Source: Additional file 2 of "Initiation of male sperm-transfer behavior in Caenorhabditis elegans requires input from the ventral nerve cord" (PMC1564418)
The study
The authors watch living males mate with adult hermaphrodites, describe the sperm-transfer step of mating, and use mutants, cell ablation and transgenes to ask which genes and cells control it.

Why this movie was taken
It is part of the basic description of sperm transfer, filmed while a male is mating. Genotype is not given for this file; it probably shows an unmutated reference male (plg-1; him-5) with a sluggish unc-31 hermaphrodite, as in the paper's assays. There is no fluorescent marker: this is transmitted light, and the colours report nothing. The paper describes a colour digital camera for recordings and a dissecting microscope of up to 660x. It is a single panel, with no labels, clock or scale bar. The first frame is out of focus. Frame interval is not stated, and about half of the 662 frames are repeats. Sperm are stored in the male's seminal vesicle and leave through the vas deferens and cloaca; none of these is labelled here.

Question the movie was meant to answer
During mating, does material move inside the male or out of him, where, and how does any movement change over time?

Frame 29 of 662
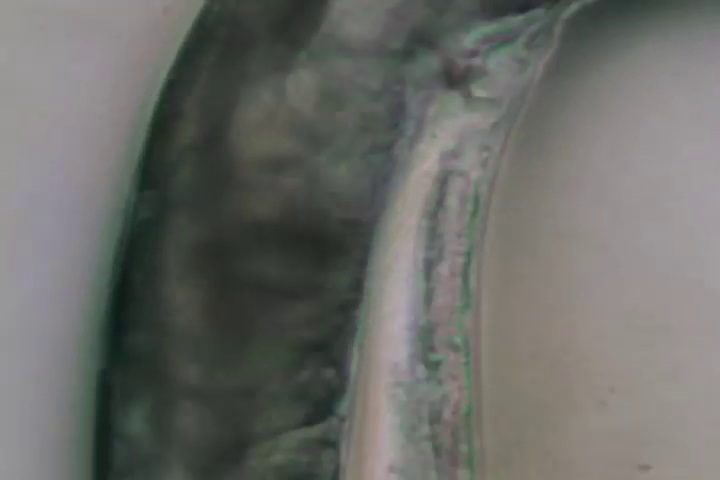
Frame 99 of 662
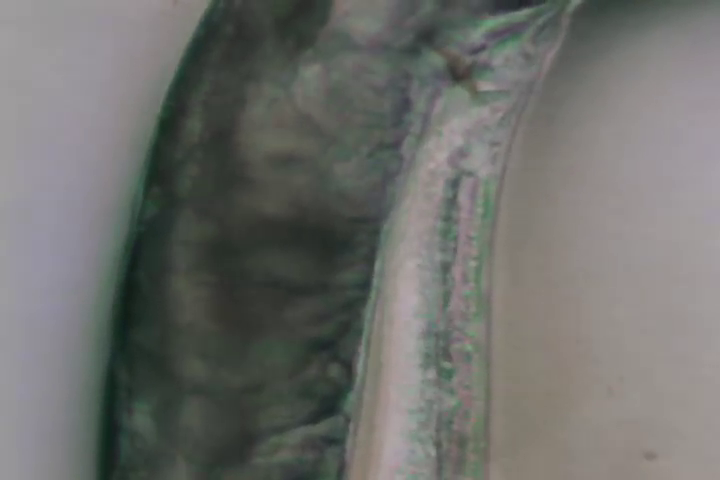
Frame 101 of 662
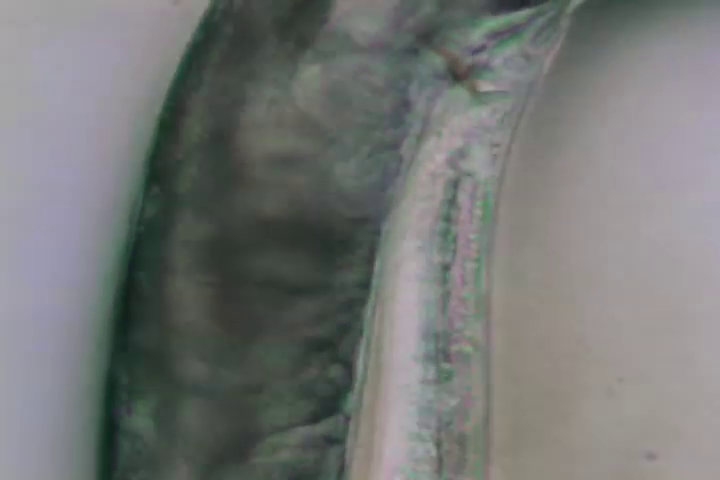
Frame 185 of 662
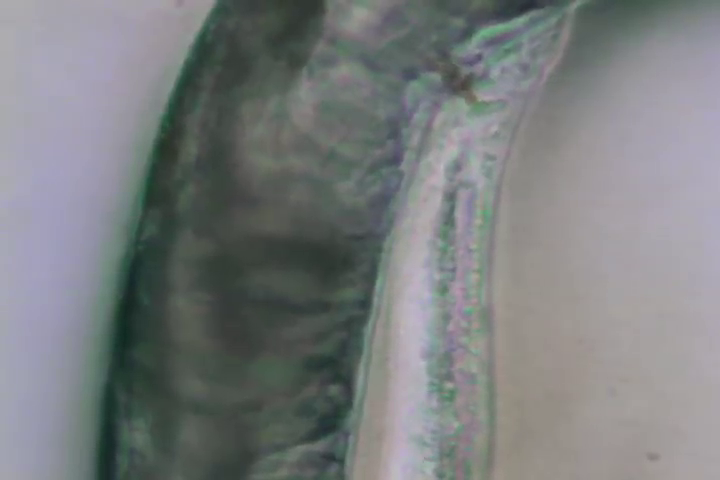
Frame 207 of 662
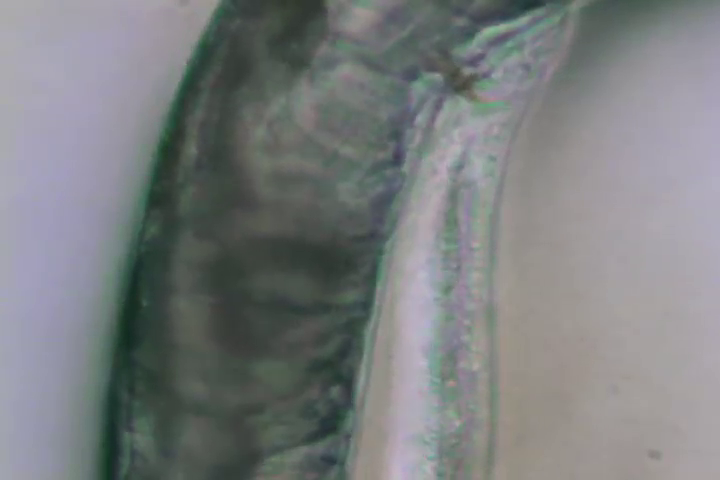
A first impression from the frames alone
Transfer has two textures: a packed mass with a front, then a dilute stream of single grains. Seen: a dense granular front advances past the stationary gut, quickens after about frame 85 and has cleared the visible strip by about 117. A looser run of specks goes tailward between about 225 and 309. Known (from my earlier notes): seminal material is delivered in steps with a pause (PMC3219595). Inference: the first mass may be mainly spermatids, and the later stream may be leftover sperm, secreted globules or sperm metered one by one through the valve. The background does not predict a change from bulk to single-grain flow. The blurred stretch from 208 to 223 hides how the second phase starts.

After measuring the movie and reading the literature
Sperm leave in a burst, then a trickle
In the one mating male filmed here, a dense column of material runs down the presumed sperm duct towards the tail and clears, and a much sparser tailward stream follows, as the paper itself describes in words (most sperm leave early, then a few more intermittently).

What cannot be tested comes first. Nothing in this movie identifies the moving material, individual grains are not resolved, and the sparse phase was found in one male only: 1 of 1 followed through both phases, 0 of 2 other movies. S1 ends too early and S3 is too small and mobile to decide.

A male C. elegans passes sperm from the seminal vesicle through the vas deferens and out near the spicules. The large dark animal here is the hermaphrodite; the male lies along its right side, tail up. I take the clear strip in the male to be the vas deferens, by position (inference).

In kymographs of that strip a granular front moves towards the spicules at about 2.1-2.2 px per file frame to frame 81 and 3.9 from 83 to 97. The upper strip is clear by about 117. At 125-165 no tailward motion is detected, although body movement makes this a weak null. From 227 to 309 thin tailward streaks return. They exceed a time-permutation null at z 4.1 to 6.3 in three lumen bands, while gut and dorsal wall stay within 1 and the hermaphrodite is slightly negative.

Measurements against a clean reading: a fourth lumen band shows no significant later flow (z 1.4, 0.9); controls reach about 2 in one short window; an earlier slope test was only modestly positive; and the lumen does not darken.

Focus was tested directly. Blurring the first phase to the later signal level would halve gut texture to 3.5, but it was 6.7-6.9. Uniform loss of focus therefore does not explain the weaker stream, though a depth-specific effect remains possible.

Two corrections to the first reader. Weak tailward motion is suggested before the blurred frames, at 167-205, in two of three bands. And the later stream starts at about the packed column's speed, near 2.1, and falls to about 1.2, which gives no support to a different transport mode. 'Single grains' is unshown.

The ordinary explanation suffices. The authors cite this same file for release and continued transfer and write that most sperm go at the beginning, then a few intermittently. Figure 1 separates the two steps; Figures 4 and 6 add only anatomy. Labelled TRY-5 moves largely before and with sperm, and its pause precedes sperm transfer, making late secretion less likely, not excluded.

Verdict: a two-phase flow in one male, already described in the source paper. Composition and mechanism are untested.

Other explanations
(1) The later stream is mainly secreted globules or seminal fluid: about 10%. For: vas deferens and valve cells hold large secretory globules. Against: labelled TRY-5 was released largely before and with sperm, in 5 of 5 fully observed matings, but that is one protein. Not testable here.
(2) Equal flow seen less well because focus changed at 207-225: under 5% as the whole story, plausible as a contributor. Against: the blur needed would halve gut texture, which stayed at 6.7-6.9; the lumen is already brighter from 125, before that change. Limit: the test used uniform blur; the lumen could lie at a different depth from the gut.
(3) Body movement or registration error: about 3% as the whole of phase 2. Against: full-window controls are null. For: controls reach 1.9-2.0 at 249-267.
(4) Active one-by-one metering at the valve: about 10%, not exclusive with sperm. The valve is not in view and the authors could detect no valve shape change.

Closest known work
PMC1564418 (opened; source): the nearest. Same: majority first, then a few sperm intermittently, from the same file. Left as new: only descriptive speeds and motion energy in one male, and a hint that sparse flow begins before the blur.
PMC3219595 (opened): TRY-5 leaves the vas deferens, a pause follows, then the valve pool leaves, immediately followed by sperm. Same: stepwise delivery. Differs: its pause precedes sperm, so it is not the lull after the main mass.
PMC4103683 (passages opened): valve and muscle calcium at initiation and release; no bulk-then-trickle measure in the passages read.
PMC5295609 (passages opened): gut and defecation circuit at sperm release; none in the passages read.

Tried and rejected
Chained registration drifted; not used. Whole-field registration left whole-body motion in frames 319 onwards; not used. Cross-correlation after median removal gave lag-1 peaks of 0-3 px in phase 2 with weak longer-lag peaks (0.09-0.25), including 0 and 4 px at lag 4. Shear-sum slopes: phase 2 only modestly above null (1.51 against 1.08; 4.02 against 2.25; 5.95 against 3.20), and 125-205 slightly favoured headward. These were replaced by opponent energy with permutations, which clearly finds phase 1 (z up to 7.3). Frames after 309 showed no clean continuing stream, uninformative because shape and focus change. S3 kymographs dominated by bending. Several bands and windows were tested, so z near 3 is only suggestive.

